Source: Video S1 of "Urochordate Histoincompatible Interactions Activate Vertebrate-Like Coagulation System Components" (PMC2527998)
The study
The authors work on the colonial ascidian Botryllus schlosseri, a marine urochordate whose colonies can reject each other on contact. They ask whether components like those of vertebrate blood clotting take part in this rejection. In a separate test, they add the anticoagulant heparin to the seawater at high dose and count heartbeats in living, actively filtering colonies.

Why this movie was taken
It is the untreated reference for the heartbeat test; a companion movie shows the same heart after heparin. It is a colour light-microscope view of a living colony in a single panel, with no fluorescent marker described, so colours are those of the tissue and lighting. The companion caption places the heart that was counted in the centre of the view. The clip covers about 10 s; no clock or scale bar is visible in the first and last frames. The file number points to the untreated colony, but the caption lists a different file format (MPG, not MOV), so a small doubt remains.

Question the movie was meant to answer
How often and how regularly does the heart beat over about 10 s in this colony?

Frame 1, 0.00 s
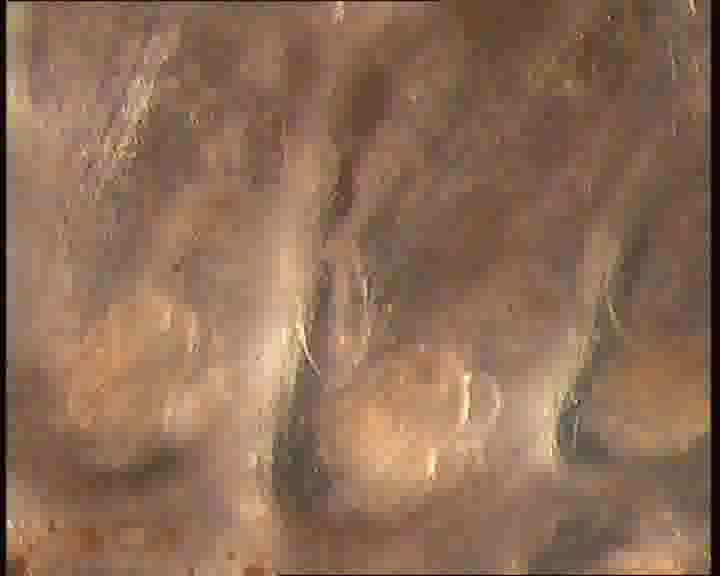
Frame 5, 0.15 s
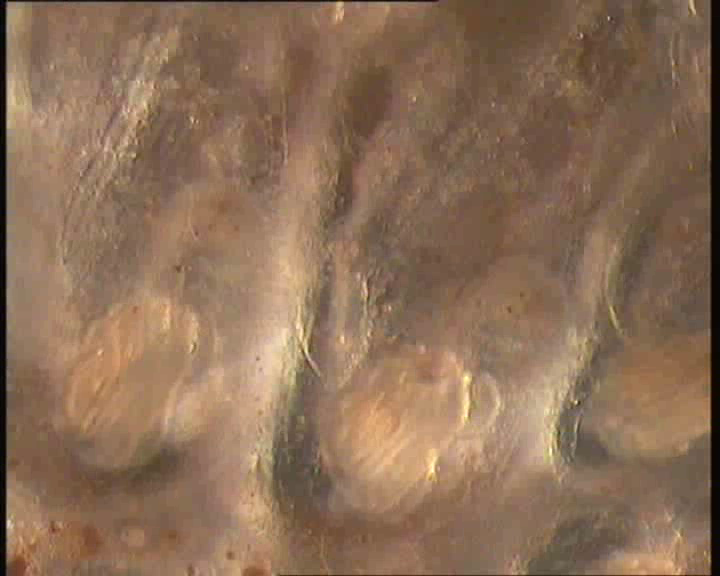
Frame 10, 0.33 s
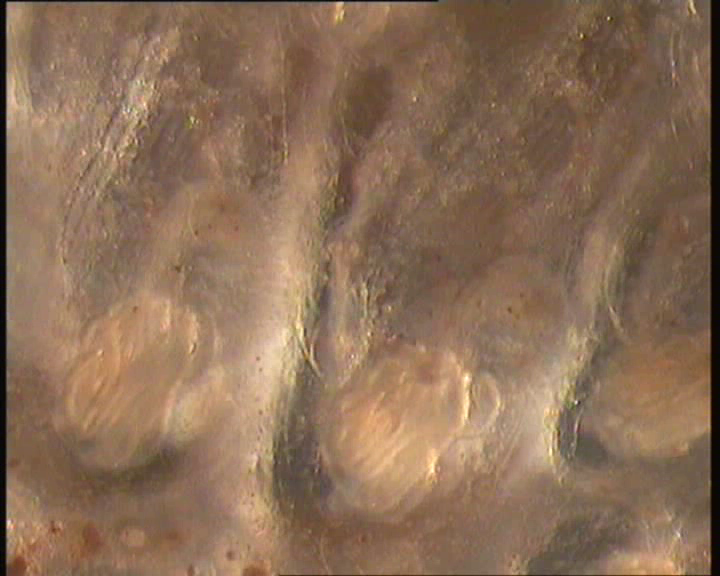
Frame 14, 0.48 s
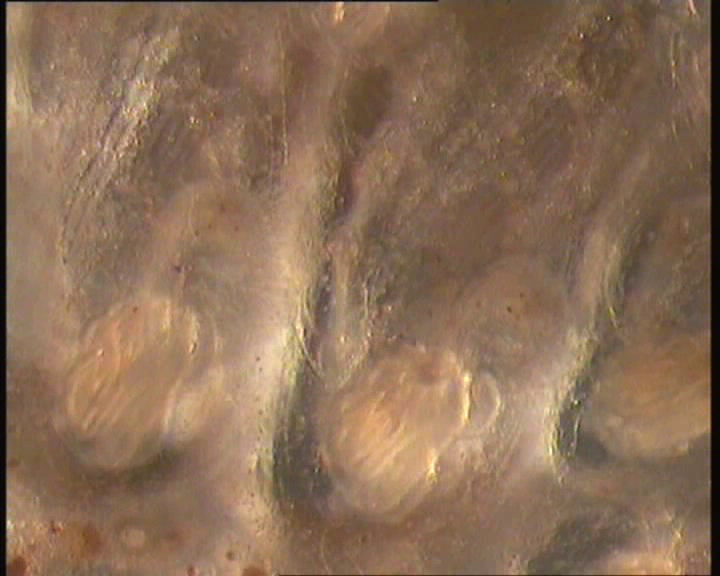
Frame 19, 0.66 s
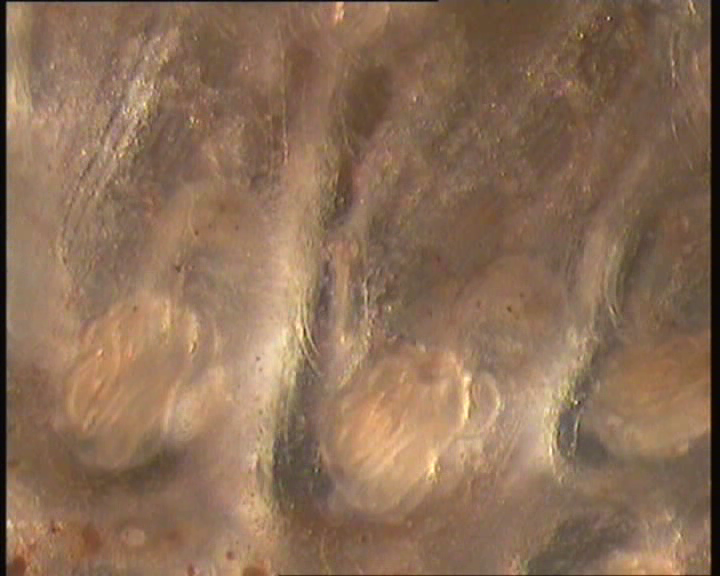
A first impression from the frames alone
Three hearts pump in the same direction but do not share a beat. The earlier notes record waves running toward the stomach in all three hearts for the whole clip, at different steady rates of about 89, 91 and 94 per minute. Timing is therefore independent while direction agrees. If each heart chose its direction independently and equally often, three would agree in about one clip in four, so this may be chance. It could also mean that a slow shared signal, such as back-pressure in the common blood system, sets direction while a local pacemaker in each zooid sets rate. The companion movie shows the central heart pumping the other way, so direction does change in this colony.

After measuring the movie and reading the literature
Neighbouring sea-squirt hearts: own beat, own direction
In one sea-squirt colony, three neighbouring hearts beat at slightly different rates while pumping the same way, but in a second clip taken under heparin one of four hearts pumps opposite to the others, so the shared direction is not fixed and may be chance.

A Botryllus colony is many small zooids, each with its own tubular heart, plumbed into one blood system. The first reader saw three hearts pumping the same way at unequal rates and wondered whether a shared signal sets direction.

The limits come first. There is one colony and one untreated clip of ten seconds. Whether reversals cluster, and whether cut vessels change that, cannot be tested here. No reversal is recorded.

The observation holds. In the untreated clip the left, centre and right hearts beat at 89.1, 91.3 and 93.4 per minute, each very regular, and left slides against right by more than half a cycle. No common clock drives these three. All three, and a fourth at bottom right, send every traced beat toward the stomach. The left heart is the weakest reading, clear only along part of its length. The bottom-right heart cannot be separated in rate from the centre. A fifth heart, of which only the tip is visible, seems to run the other way.

The shared-direction idea does less well. In the companion clip, after heparin, 1 of 4 hearts runs downward (left, 5 of 5 beats) and 3 of 4 run upward (26 of 26 beats), and the signs hold when the sampling line is moved across each heart. Neighbours on one blood system can thus oppose each other for about seven seconds. This meets the first reader's refutation test once, but under a drug; heparin may have broken a normal coordination. Three hearts agreeing is a one-in-four event by chance. Strict shared control is unlikely; loose following stays open. A review states that a bud's heart reverses soon after the adult's, and the odd heart out under heparin was slowing and then stopped. That it was about to reverse is inference.

One by-product may matter more. The heparin clip is the paper's example of slowing: eight beats in the central heart. I also count eight, but its intervals lengthen and it goes quiet near 9 s, while its right-hand neighbour gives eleven and speeds up slightly. All four hearts are slower than in the untreated clip, so the slowing is real here, but its size depends on which heart is counted. The paper's mean at five minutes is about twelve. One clip does not overturn its n=10 average.

The paper's passages and its two heparin figures do not treat direction or neighbouring hearts. Tunicate heart reversal is textbook knowledge. The nearest paper I opened is the Botryllus anatomy review; what is left as new is the comparison among neighbours. I rate it a modest new case of a known kind.

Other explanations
1. A shared signal strictly sets direction (back-pressure, or epithelial conduction along vessels). For: 4 of 4 readable hearts agree in S1; epithelial coordination of cardiac contractions has been proposed. Against: neighbours opposed for about 7 s in S2; possible fifth heart in S1. About 5% as strict control in all conditions.
2. Loose coupling, hearts following each other's reversals with a delay. For: bud follows adult; the odd heart out in S2 was stopping. Against: no reversal seen; the stop could be heparin. It is one form of the leading account; about 35%.
3. Heparin broke a normal shared direction. For: S2 is the treated clip; the paper notes irregular rates at times. Against: nothing I read reports that heparin changes direction. About 20%; untestable here.
4. Artefact (drift, codec, wall reflections, aliasing). Against: about 27 frames/s for 1.5 beats/s; opposite signs in one clip; null lines near zero; signs hold on neighbouring lines. The weakest measurement is left in S1. Under 3% for the S2 disagreement.

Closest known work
Nearest: PMC4006837 (opened). The Botryllus bud heart 'is coordinated by the heart of the adult generation, since it reverses ... soon after' the adult. Same: direction compared between hearts of one colony. Differs: adult and bud. Left as new: rate, phase and direction compared among neighbouring zooids' hearts in one field, with opposite directions in one clip.
PMC2753633 (opened): reversible helicoidal contraction; cites a proposal that epithelial impulses coordinate cardiac contractions across zooids. No recordings of several hearts; the drift here speaks against beat-by-beat coordination.
PMC5160921 (opened): solitary Corella, one heart, reversing about every 4 min.
PMC8060491 (opened): blood-flow reversals in Botryllus vessels, hearts not compared.
PMC9720745 (opened): zooid brains largely autonomous, ampullae synchronous; hearts not measured in the passages returned.
Older circulation work they cite (for example Mukai 1978) could not be opened and may already describe this.

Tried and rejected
Fifth heart in S2: the field has shifted and the top-right region gave only noise; dropped. Left heart's stop as a focus or whole-frame effect: rejected, its motion fell to the local background while the right heart was unchanged. Half-length direction indices: too short to decide for bottom right and for left in S1. Lag maps on the hearts' left rims: not used, cross-wall gradients dominate. S2 whole-clip spectra for left and centre: not used as rates, those hearts slow within the clip. Ten literature searches found no paper comparing adult zooids' hearts.

